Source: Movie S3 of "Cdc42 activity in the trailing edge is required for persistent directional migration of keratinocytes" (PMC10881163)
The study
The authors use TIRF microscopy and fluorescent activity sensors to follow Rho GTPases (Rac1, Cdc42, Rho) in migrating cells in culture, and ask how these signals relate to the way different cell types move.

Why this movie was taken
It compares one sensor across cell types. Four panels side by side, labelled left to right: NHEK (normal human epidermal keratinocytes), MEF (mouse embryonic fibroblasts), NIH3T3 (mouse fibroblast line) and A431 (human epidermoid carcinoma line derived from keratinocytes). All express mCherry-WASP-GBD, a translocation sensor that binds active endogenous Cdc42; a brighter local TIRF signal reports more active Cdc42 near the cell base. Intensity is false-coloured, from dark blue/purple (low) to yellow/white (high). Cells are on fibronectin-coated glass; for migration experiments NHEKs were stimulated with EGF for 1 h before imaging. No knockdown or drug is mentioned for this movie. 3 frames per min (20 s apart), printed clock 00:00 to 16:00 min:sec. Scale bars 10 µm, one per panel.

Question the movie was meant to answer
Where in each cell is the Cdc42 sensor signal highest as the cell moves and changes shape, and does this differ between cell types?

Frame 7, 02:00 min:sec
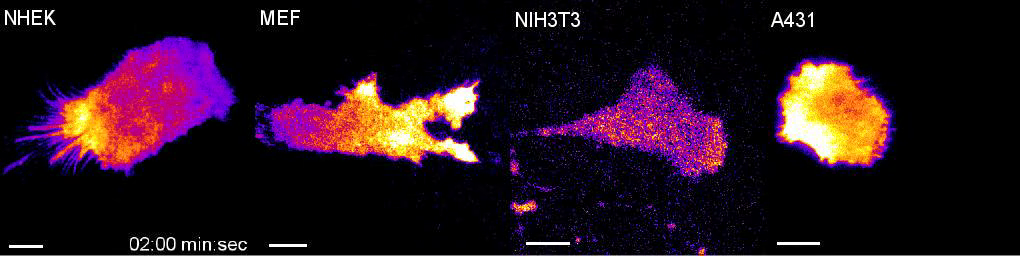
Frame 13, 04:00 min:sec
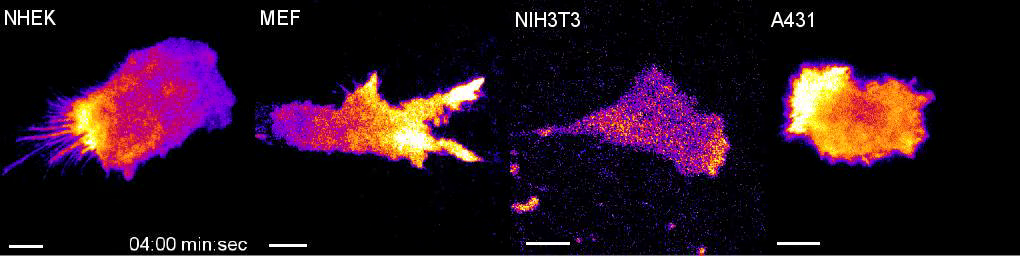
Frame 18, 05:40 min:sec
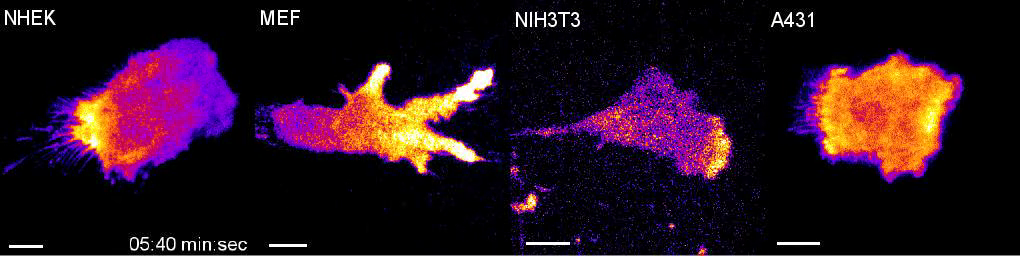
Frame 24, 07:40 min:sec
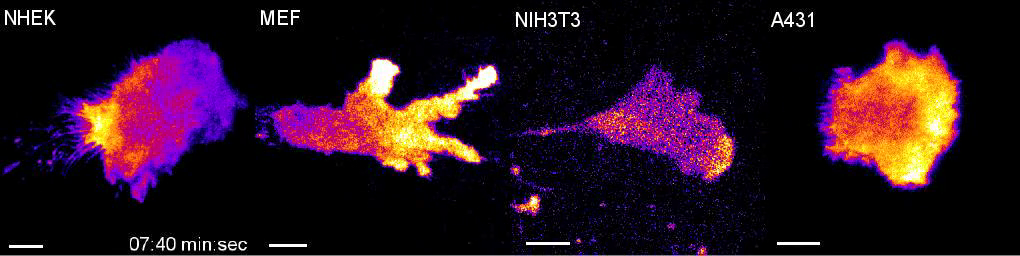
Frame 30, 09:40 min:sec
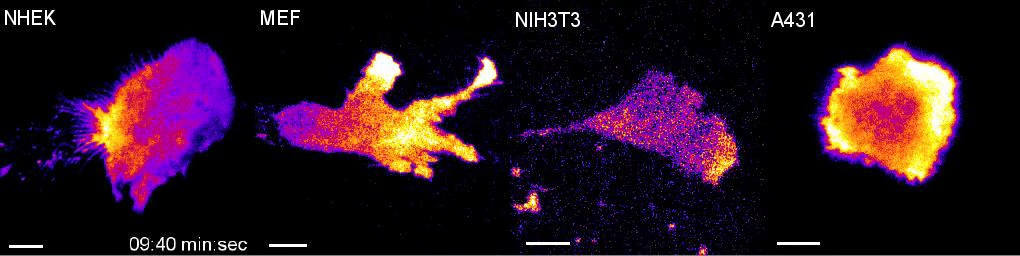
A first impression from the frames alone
A431 advances mostly when Cdc42 is highest at the rear and pauses when it is highest at the front, transiently resembling the NHEK. Seen: the front pushes out at 02:20-04:00 with signal at the trailing side, scarcely advances at 06:40-09:40 with an intense front crescent, then advances from 10:00 as the crescent fades and the rear rim becomes highest. An exception is 12:00-13:00, when advance continues through an interior burst. Established: A431 derives from keratinocytes. Inference: the carcinoma cell may retain the NHEK rear-Cdc42 migration state but hold it only intermittently, so its variable polarity would be switching between states, not an absence of a rule.

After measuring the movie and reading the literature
Cdc42 polarity and edge motion in one A431 cell
In one crawling A431 carcinoma cell the rear-bright-means-advance pattern holds for part of the movie but not all of it, and the sturdier observation is that the Cdc42 signal was higher before than after a local retraction in 3 of 3 retractions that could be tested.

What cannot be tested comes first: this is one A431 cell without a volume marker, with two main front advances and no perturbation. Neither a cell-line rule nor a mechanism can be established.

The reader proposed that the cell advances when Cdc42 sensor is brightest at the rear and pauses when it is brightest at the front, switching in and out of a keratinocyte-like state. Inside the chosen frames the sequence is real. The front moves at up to 4.3 µm/min with a bright rear, stands still in frames 24-30 behind a bright front crescent, and advances again at up to 2.8 µm/min as the rear becomes brighter. The correlation there is -0.86, but a time-shift test gives p = 0.16.

It is not a rule. The rear is brighter in frames 1-5 and 40-49 while the front hardly moves; the front is brighter in frames 16-22 while it advances. Front advance occurs in 18 of 34 rear-bright and 7 of 15 front-bright frames, and the whole-movie correlation is -0.35, p = 0.34.

A local delay is a somewhat better description. In a map of the whole outline, the correlation is -0.35 when signal is read 120 s before motion and +0.32 when read 180 s after, beyond 355 shifted controls, and robust to segmentation. By events, signal is higher before than after in 3 of 3 testable retractions, with two more cut off by the end of the movie, and higher after than before in 2 of 3 protrusions. The failure is important: the second main front advance has its bright phase before it. The second half of the movie shows almost no sector correlation, and front-only and rear-only lag tests give p = 0.07 and 0.44.

The method recovers rear enrichment in the keratinocyte and front enrichment in the MEF of this movie. The keratinocyte's bright rear persists while retracting, whereas the A431 rear dims, which weakens but does not exclude the reader's keratinocyte reading. TIRF thickness changes and chance remain serious rivals.

The source paper already says A431 Cdc42 is raised in protrusion and retraction, and Fig. 1E plots what appears to be this cell; Fig. 2 has no A431. Fibroblast work showed Cdc42 persisting through protrusion, stalling and retraction; A431 work ordered Rac, Arhgef11/12 and Rho, without placing Cdc42 in the sections read. What remains new is a provisional timing in one cell.

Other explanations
1. Reader's state switching, intermittent NHEK-like rear-high migration. For: both main advances (2 of 2) include rear-high phases, frames 7-15 and 32-39, and the second begins as the front crescent fades (1.18 before, 0.99 after). Against: rear-high without advance in frames 1-5 and 40-49, advance while front-high in frames 16-22; the A431 rear dims at fastest retraction whereas the NHEK kymograph keeps a bright retracting rear; R/F >1 in 100%, 100% and 82% of frames of 3 NHEKs vs 67% in A431. Mechanistic retention of an NHEK state is untested. About 20%.
2. Thickness/adhesion in TIRF: fresh lamella dim, settled lamella bright, detaching edge dim. For: single-channel panel; EGFP normalisation is described only for Fig. 1A profiles. Against: the lag persists with the rim starting 2.8 µm inside the edge. Not excluded, about 20%.
3. Chance alignment of a few slow events. For: p = 0.07, 0.16, 0.34, 0.44, one cell. Against: sector-map null. About 25%.

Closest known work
Nearest: PMC10881163 (opened; the source): same cell type, sensor and apparently same cell; Cdc42 raised in protrusion and retraction; kymograph. Left over: timing relative to edge velocity.
PMC4766498 (opened, passages): fibroblast Cdc42 FRET sensor; Cdc42 intensifies during evoked protrusion, stalling and retraction, MRCK suggested. Same: Cdc42 outlasts protrusion. Differs: fibroblasts, drug/PDGF-evoked, FRET.
PMC10724141 (opened, passages): A431 protrusion-retraction cycles; Rac ~0 s, Arhgef11 ~160 s, Arhgef12 ~210 s, Rho >470 s after protrusion. Same cells and lag logic; Cdc42 is not placed in the cycle in the sections read.
PMC8942371 (abstract only): Rac1/RhoA timing. PMC4010534 (abstract only): Cdc42 at MEF protrusions. PMC4669460 (abstract only): Cdc42/Rac1 response functions for edge motion.
Left as new: only a provisional Cdc42 timing in one A431 cell.

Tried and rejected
The standard ImageJ Fire decode left a residual of about 20 levels; replaced by an empirical colour curve, monotonic but not calibrated. First NHEK bar estimate (66 px) included clock text; redone at 34 px. Zero-lag protruding/stalled/retracting means barely differ in A431 (1.015/1.065/1.084), while the method finds NHEK retraction-high (1.19 vs 0.84) and MEF protrusion-high (1.22 vs 1.05). Other NHEK controls are weaker: S2 1.01 vs 0.83, S1 1.05 vs 0.93, with approximate or misread scale. My earlier stronger lag claim was narrowed: front-only and rear-only lag tests give p = 0.07 and 0.44; in the second half the front correlation is +0.87 to +0.93 at signal 180-240 s BEFORE velocity, contrary to the first half, though short series allow spurious high values. Searches found no A431 Cdc42 timing paper.

